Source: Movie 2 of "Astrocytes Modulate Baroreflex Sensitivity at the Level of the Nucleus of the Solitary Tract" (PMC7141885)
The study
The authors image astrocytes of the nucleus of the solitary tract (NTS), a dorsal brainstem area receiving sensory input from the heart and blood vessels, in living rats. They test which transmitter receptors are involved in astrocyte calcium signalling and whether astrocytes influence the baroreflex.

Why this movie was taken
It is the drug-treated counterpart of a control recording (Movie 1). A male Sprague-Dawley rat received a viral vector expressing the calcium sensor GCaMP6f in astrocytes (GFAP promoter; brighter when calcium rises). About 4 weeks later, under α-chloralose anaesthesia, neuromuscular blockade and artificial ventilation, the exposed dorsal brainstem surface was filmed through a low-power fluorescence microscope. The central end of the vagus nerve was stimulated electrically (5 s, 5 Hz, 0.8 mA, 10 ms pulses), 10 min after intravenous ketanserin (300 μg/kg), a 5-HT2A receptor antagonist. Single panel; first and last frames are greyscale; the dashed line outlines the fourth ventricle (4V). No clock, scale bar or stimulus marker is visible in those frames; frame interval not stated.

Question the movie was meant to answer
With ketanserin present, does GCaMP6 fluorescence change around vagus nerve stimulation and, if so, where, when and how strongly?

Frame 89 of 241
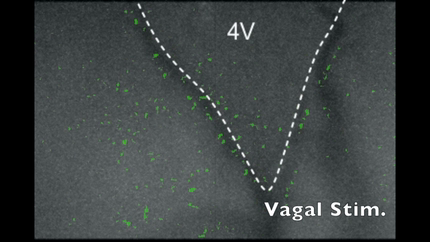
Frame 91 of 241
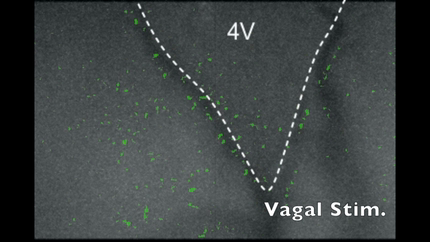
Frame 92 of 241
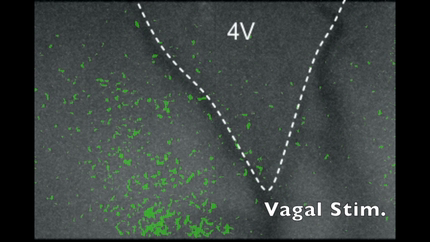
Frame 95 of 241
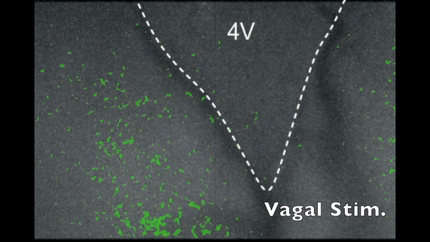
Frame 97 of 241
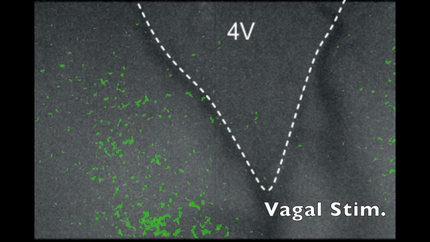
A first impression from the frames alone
A brief one-sided astrocyte response survives ketanserin. Seen: sparse points at 89 become a dense field at 92-93, thin at 95-98 and are nearly gone at 104. The signal grows in smooth tissue away from the dark margins and stays in the lowest display band. According to the earlier notes, the control covers the same territory far more strongly and for longer. Inference: 5-HT2A blockade, or another action of ketanserin, removes most of the amplitude and duration but leaves an early component, possibly driven by glutamate. Thresholding exaggerates both the growth and the collapse.

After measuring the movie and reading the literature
Weak, brief astrocyte response persists despite ketanserin
In one rat given a serotonin-receptor blocker, vagus nerve stimulation still briefly lit up brainstem astrocytes, mostly on one side; this is the partial block that the paper itself reports, and what drives the remainder was not tested.

What drives the remaining signal could not be tested: the movie has no AMPA blocker, vehicle trial or unthresholded values. What can be seen is that in this one rat, in 1 of 1 ketanserin movie, vagus nerve stimulation still evokes a small astrocyte signal.

Coloured area in left tissue rises from 0.04% (frame 86) to 1.0% (89) and 9.5% (92), then falls to 6.3, 4.7, 2.2 and 0.18% at 95, 98, 101 and 104. Before stimulation it never exceeds 0.012%. Source frames are repeated three times, so this is five time points. It is mostly one-sided, with 1.4% on the right, consistent with ipsilateral stimulation. Frame 89 is mixed with scatter in the ventricle and its map hardly matches control. The control covers 76% of the same tissue, with yellow and red never seen under ketanserin. The maps agree moderately (0.69 at frame 92).

The grey background is essentially one still image shared by both movies, so only suprathreshold pixels carry data. The collapse is faster than a scaled control at the same time points predicts. Moving ketanserin one source frame earlier largely repairs the fit, so an offset between trials is as good an explanation as a lost late phase. The residue becomes more caudal through frame 101, though not in the few pixels at 104. These are single-trial hints.

The main point is already published. The mean peak fell from 1.0 to 0.46 in five rats, with these movies cited, and the Discussion calls the 5-HT2A contribution partial, about half. By eye in Fig. 4C, 4 of 5 rats keep a clear response, one falls to about zero, and one is slightly higher than its second control. So neither universal survival nor a universal large loss can be claimed. In separate experiments CNQX removed the mean response, although its image keeps some green along a dark line and near the ventricle. An AMPA route is supported by slice work reviewed in PMC7378570. For this residue it remains an inference.

The mean trace in Fig. 4A is smaller, peaks marginally earlier and decays over a similar span, and in the movie control starts at the same source frame. A graded reduction is simpler than a distinct early component. Rundown is less likely because the two controls do not differ, but no later vehicle trial was found.

Verdict: observation confirmed; partial survival is in the source paper; glutamate as its cause is plausible and untested; loss of duration and a separate early component are not established. Low interest.

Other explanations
Not mutually exclusive.
1. Thresholding of a scaled-down control transient explains the short time course (about 40% as the whole explanation). For: one display colour; Fig. 4A. Against: at control coverage 0.8-1.0, ketanserin coverage is 12.2% at 95-98 but 1.8% at 104-113. A scaled model at lag 0 fits worse (best rmse 0.047) than with ketanserin one (0.025) or two (0.032) source frames earlier, across all thresholds tried. A trial timing offset could do this. The scale is not identifiable: similar fits span about 0.45 to 0.9.
2. Rundown or time effect instead of drug (about 15%). For: fixed order, no later vehicle trial found. Against: Control 1 and 2 do not differ (ns), although two of five individual rats decline between them.
3. Movement or haemodynamics (about 10% as main cause). For: bilateral margin points at 86-88, a global part in 89-92. Against: the 86 map is anti-correlated with the control map (-0.61 to -0.71 against control 92-110, -0.21 against 89); gallamine and pressure clamp. No calcium-insensitive channel to test it.
4. Incomplete 5-HT2A block (about 30% as contributor). For: dose-dependent mean. Against: nothing decisive; untested.
5. Off-target ketanserin action: affects the meaning of the reduction; untested in vivo.

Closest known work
PMC7141885 (source, opened): nearest. It reports this partial block and names AMPA receptors as the other arm. Left as new: only the caudal contraction and faster fall in one trial, which are unreplicated.
PMC7378570 (review, opened by passages): summarises McDougal et al. 2011, in which solitary tract stimulation in slices raised NTS astrocyte calcium, sensitive to NBQX but not to mGluR1/5 or NMDA antagonists. Same glutamate route; slices, no ketanserin in the passages read. The 2011 paper was not found by search and not opened.
PMC12858143 (opened by passages): applied glutamate raises calcium in mouse NTS astrocytes; no vagal stimulation with ketanserin in the passages read.

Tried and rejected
Unthresholded dF/F: impossible, the grey background is a shared still image (fine-grain correlation between the movies 0.96 at frame 1 and 0.999 at frame 230), so drift, focus and bleaching cannot be checked there. Absolute timing: frame interval unstated. Scale estimation: first fit hit its grid limit; a wider grid confirmed that the scale is not identifiable but the lag ranking holds. Spontaneous noise: rejected by the pre-stimulus maximum.

